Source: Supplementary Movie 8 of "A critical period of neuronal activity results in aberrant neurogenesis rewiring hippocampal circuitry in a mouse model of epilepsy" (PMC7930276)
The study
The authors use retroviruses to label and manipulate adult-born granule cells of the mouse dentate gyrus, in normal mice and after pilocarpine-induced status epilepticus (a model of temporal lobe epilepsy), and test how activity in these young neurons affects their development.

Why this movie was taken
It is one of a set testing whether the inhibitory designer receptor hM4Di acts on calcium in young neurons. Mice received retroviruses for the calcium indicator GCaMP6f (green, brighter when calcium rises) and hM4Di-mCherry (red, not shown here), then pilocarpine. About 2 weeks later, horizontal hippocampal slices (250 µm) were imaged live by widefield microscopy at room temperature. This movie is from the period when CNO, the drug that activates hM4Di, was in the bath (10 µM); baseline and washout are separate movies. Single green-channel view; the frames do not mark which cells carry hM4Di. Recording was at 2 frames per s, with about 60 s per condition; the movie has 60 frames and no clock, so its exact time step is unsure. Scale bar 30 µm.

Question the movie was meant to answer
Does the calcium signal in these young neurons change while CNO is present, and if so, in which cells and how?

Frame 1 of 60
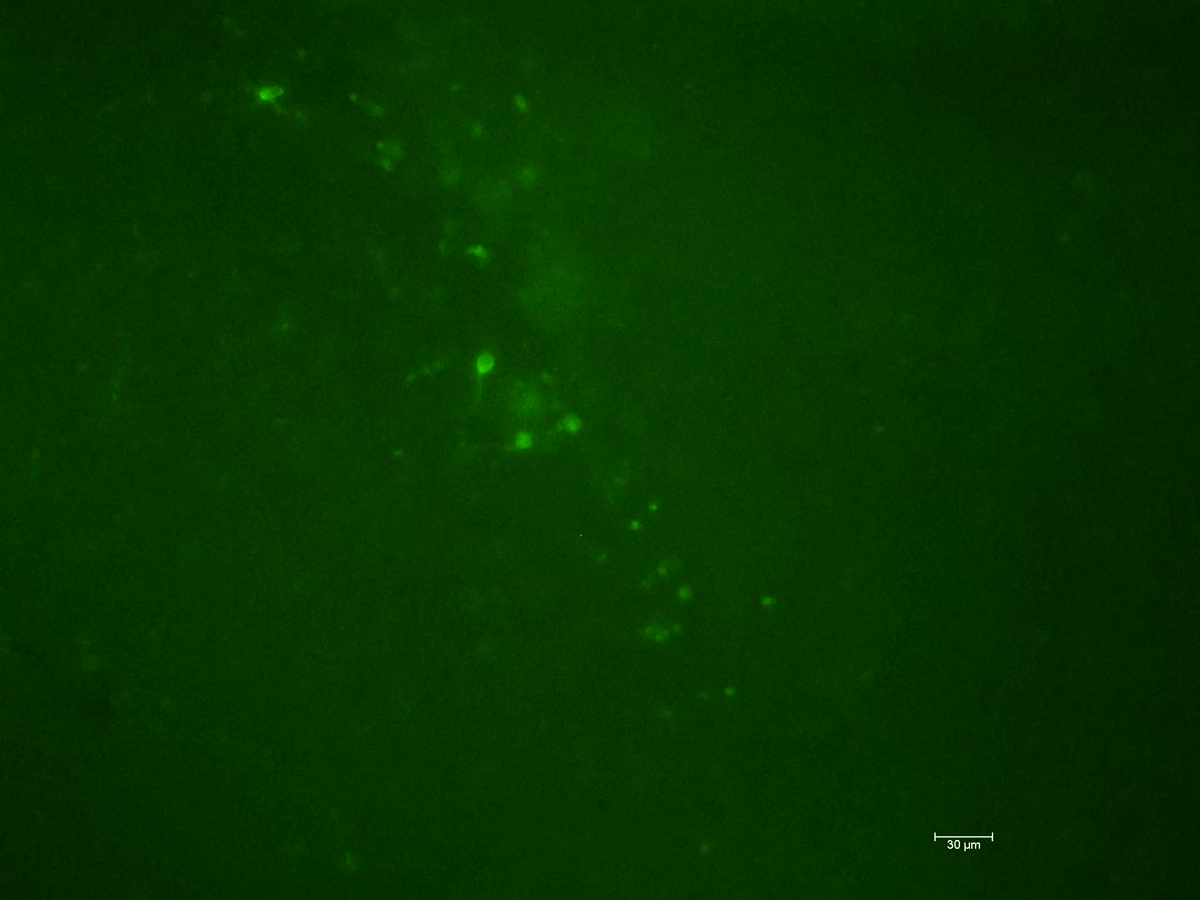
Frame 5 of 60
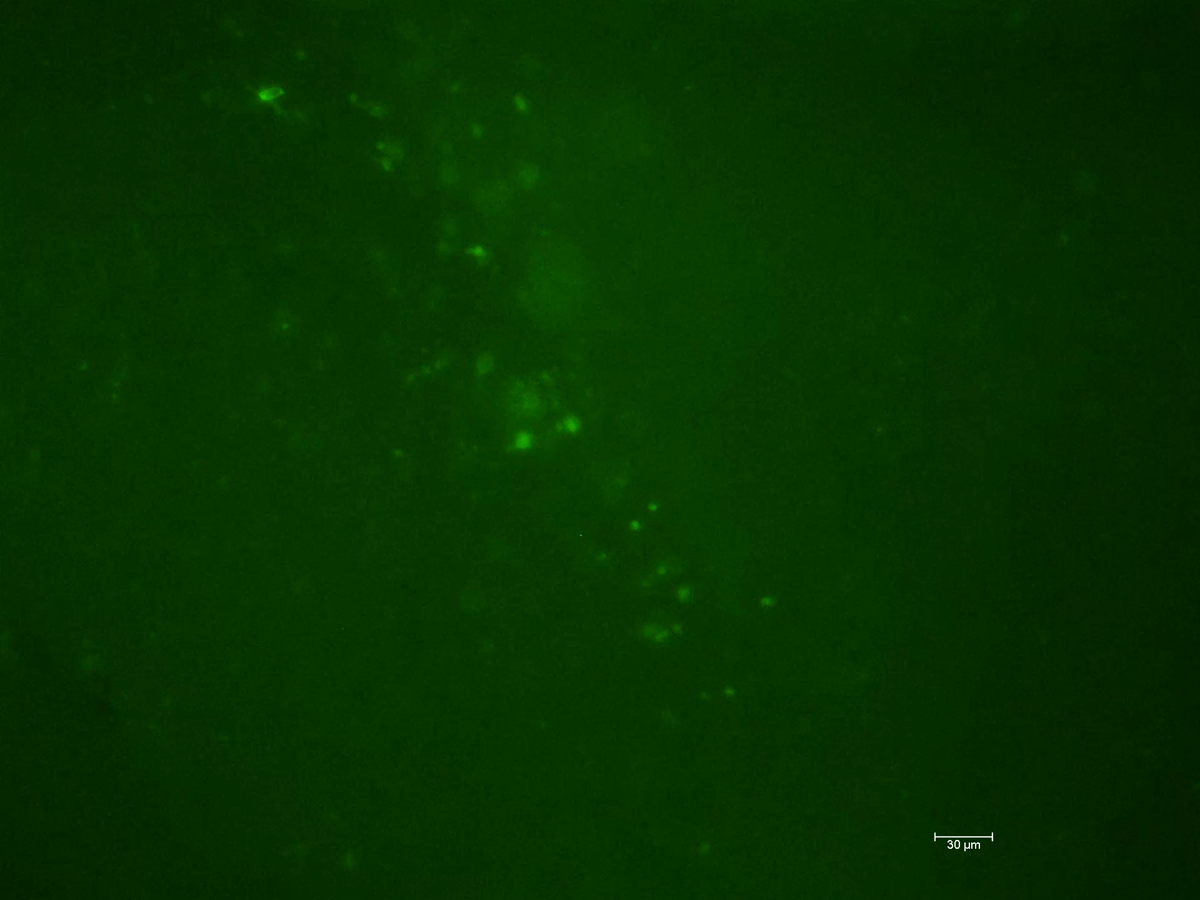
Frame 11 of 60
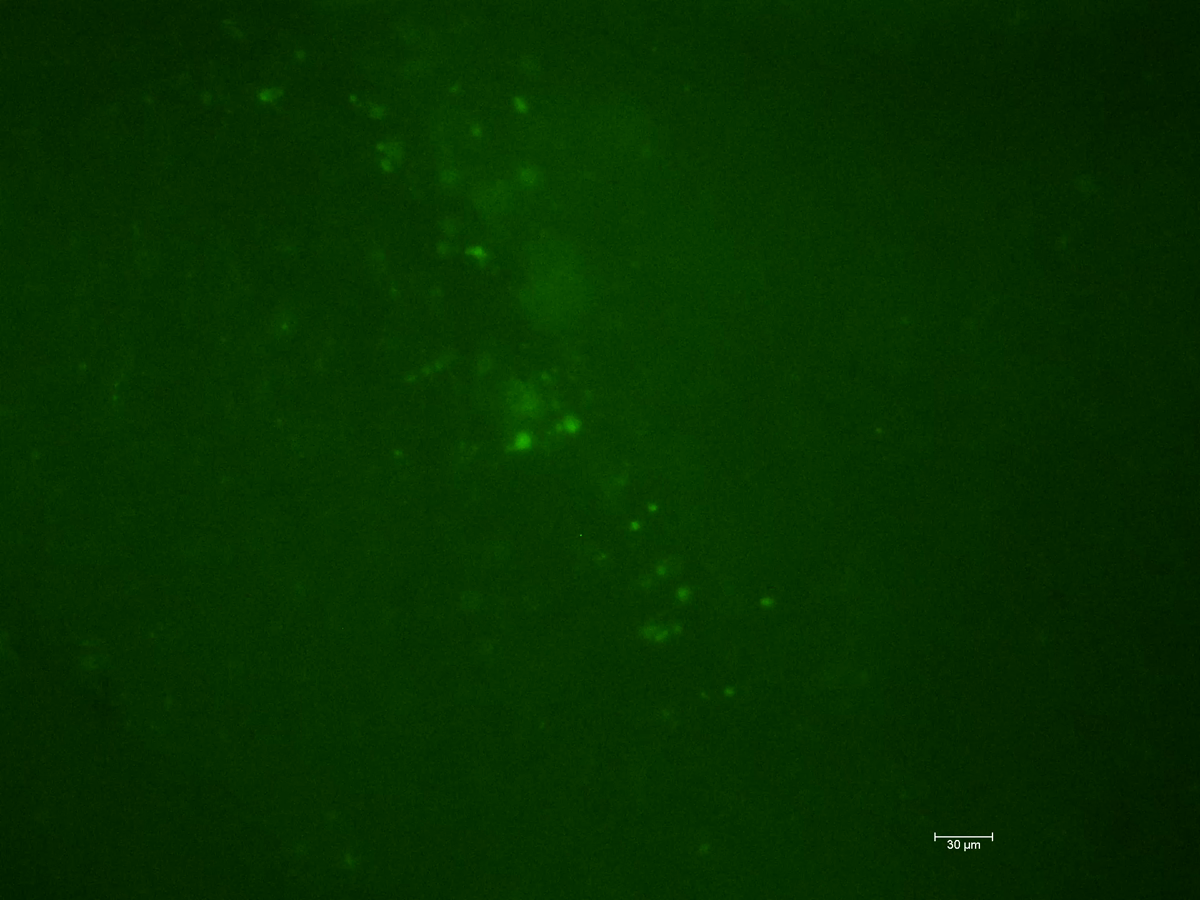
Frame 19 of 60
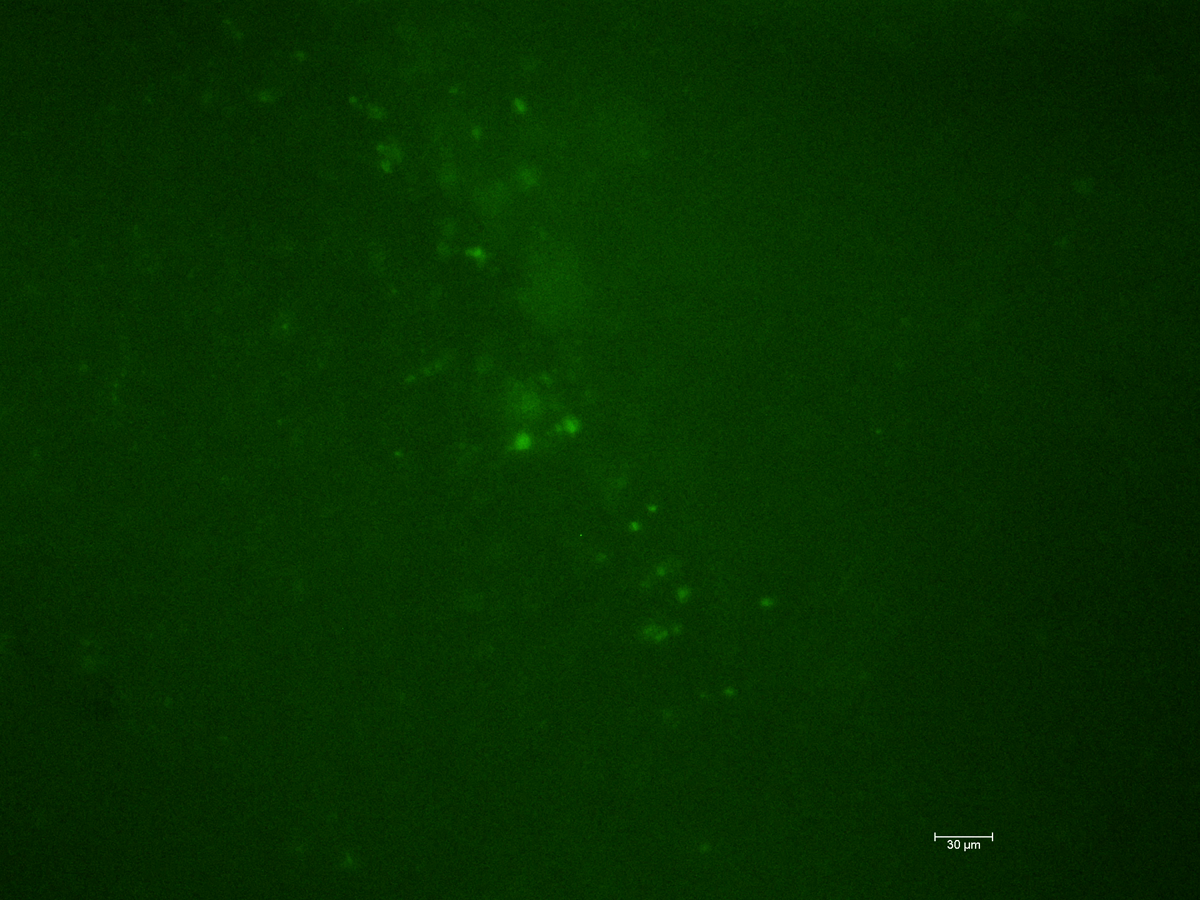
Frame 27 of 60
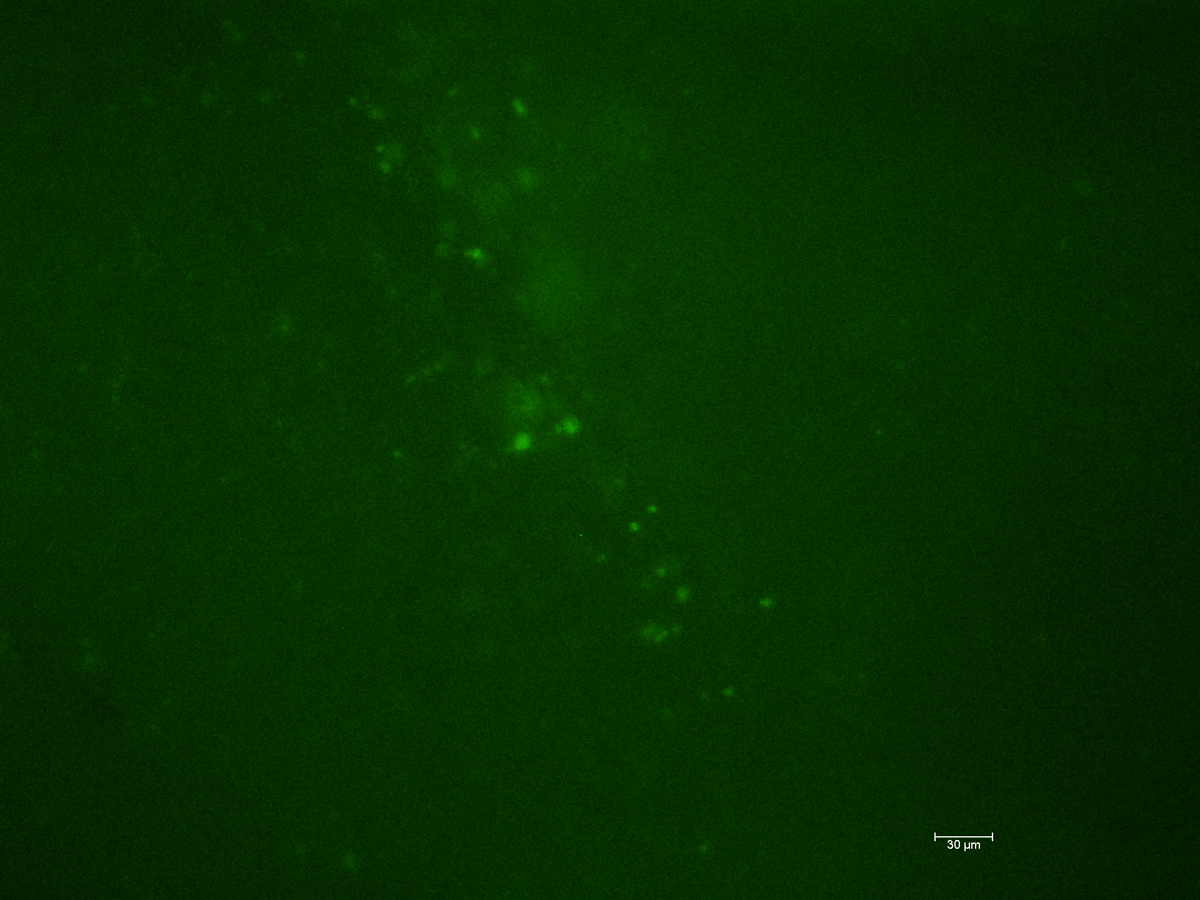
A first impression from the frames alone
Neurons active at baseline are silent under CNO apart from one opening transient, while a neighbour stays active. Seen: the first neuron falls from bright to a faint disc by about frame 9 and shows no new transient for over 50 frames; the fourth shows none. From the companion-movie comparison in the summary: the first produced four further transients in the probable baseline movie with gaps of at most about 17 frames, and both cells show rises again in the probable washout. Inference: reversible, cell-selective inhibition fits hM4Di carriers, with the cycling neuron as a non-carrier inside the same slice. An opening transient followed by silence also suggests that the receptor may raise threshold without abolishing the ability to make a large calcium load.

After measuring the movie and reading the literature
Two young neurons fall silent under CNO
Both of the two neurons that flashed with calcium before the drug stopped flashing for most of the drug recording, one recovering well and the other weakly; this matches what the paper itself reports, though one slice alone cannot prove the drug caused it.

What cannot be tested comes first: the receptor marker is not in the movie, there is one slice, no vehicle recording, and the moment of drug arrival is not shown.

Two neurons have discrete calcium transients in the baseline movie, and both, 2 of 2, make no new one under CNO (8 detected events against 0). The first opens the CNO movie at its brightest, 93 units, fades to 13 by frame 8 and then stays within 1.7 units of its mean. The fourth is flat throughout. Pasted baseline events were found at 15% size in the first and half size in the fourth, but only 39% were found at quarter size in the fourth, so small events could hide. Statistically the silence is modest: p=0.067 for each cell, 0.004 pooled, in cells chosen after the fact.

Recovery is uneven. The fourth has full-size events in wash; the first has only late ones, the largest about 30% of baseline. Three wash events against none under CNO is not significant (p=0.125), so run-down remains a rival, especially for the first neuron.

A bright neighbour flickers in all three movies, too fast for this sampling to give a rate, and nothing shows it lacks hM4Di.

The opening transient is no evidence of a raised threshold. It occurs in 1 of the 2 cells, which also opens the baseline movie bright; a third cell opens the CNO movie on a plateau; and 4 of 6 movies, three without CNO, have a cell bright at the start. Movies 5 and 9 do not. The recordings are separated by jumps.

The paper reports the result: calcium fell in hM4Di cells under CNO, recovered variably, and did not change in 15 negative cells. Two Fig. 6i traces match these neurons through baseline and the first CNO second, five of five events each (rms 0.65 and 0.32 s; chance about 0.001 or less after allowing for 20 pairings). The wash portion does not match: neither of the fourth neuron's two wash events is on its trace, and a fixed region of interest does not explain this. I therefore think it likely, not shown, that both are plotted receptor carriers and that a frame is about one second.

Nearest other work opened: PMC9336219, the same before-CNO-wash calcium design in cultured cortical neurons. PMC11489827 shows hM4Di silencing in neonatal hippocampus.

The silence is confirmed in two cells; its cause is inferred; the threshold idea is unsupported. Nothing here goes beyond the source paper.

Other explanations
1. Run-down or photodamage. For: the first neuron recovers to about 30%, and wash events overall are not significantly more than under CNO (0 v 3, p=0.125). Against: it opens the CNO movie at its highest value, and the fourth recovers fully. About 25% first, 12% fourth.

2. Chance quiet minute. For: p=0.067 per cell by exact test; cells picked after the fact; Movie 4 has a cell quiet for about 12-18 frames without CNO. Against: pooled p=0.004. About 12%.

3. Focus drift hides events. For: static spots dim by about a third; small events in the fourth would be missed. Against: stable resting signal; pasted events at 15% (first) and 50% (fourth) size found. About 4%.

4. Origin of the opening transient. Lamp or recording onset, or solution exchange: 4 of 6 movies have a cell bright at the start, 3 without CNO; but Movies 5 and 9 do not, the fourth neuron does not, and the first is above 20 units in 22% of baseline frames so luck at both starts is about 5%. About 40%. Ordinary event begun before CNO took effect: 50%. Partial receptor action (raised threshold): 10%.

5. The neighbour is a non-carrier: cannot tell.

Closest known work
PMC7930276 (opened): the source; same experiment and result. Nothing is left as new.

PMC9336219 (passages opened): nearest other paper. hM4Di-mCherry with GCaMP6m in cortical slice cultures; spontaneous calcium events for 5 min before, 10 min in CNO and 5 min after wash. Same design with longer recordings; different cells, no epilepsy.

PMC11489827 (passages opened): hM4Di stops spontaneous synchrony in neonatal CA1 slices by presynaptic inhibition without somatic hyperpolarisation. Same immature-neuron silencing; widespread expression and network mechanism.

PMC7084234 (abstract opening only): GABA-driven calcium in very immature adult rat granule cells; no DREADD.

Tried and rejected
- One continuous 180 s record: rejected by position and brightness jumps.
- Baseline event spilling into CNO frame 1: rejected; the first neuron is at 12 on baseline frame 60, 93 on CNO frame 1.
- Focus drift as cause of silence: unlikely for large events, not excluded for small ones in the fourth.
- Drug effect on the fast neighbour: undersampled.
- Extending the Fig. 6i match into wash: failed, and a fixed region of interest does not rescue it.
- Movie 6 as a quiet-gap control: a cell is quiet for about 40 frames, but drug state makes it unsuitable.
- First script failed on import.

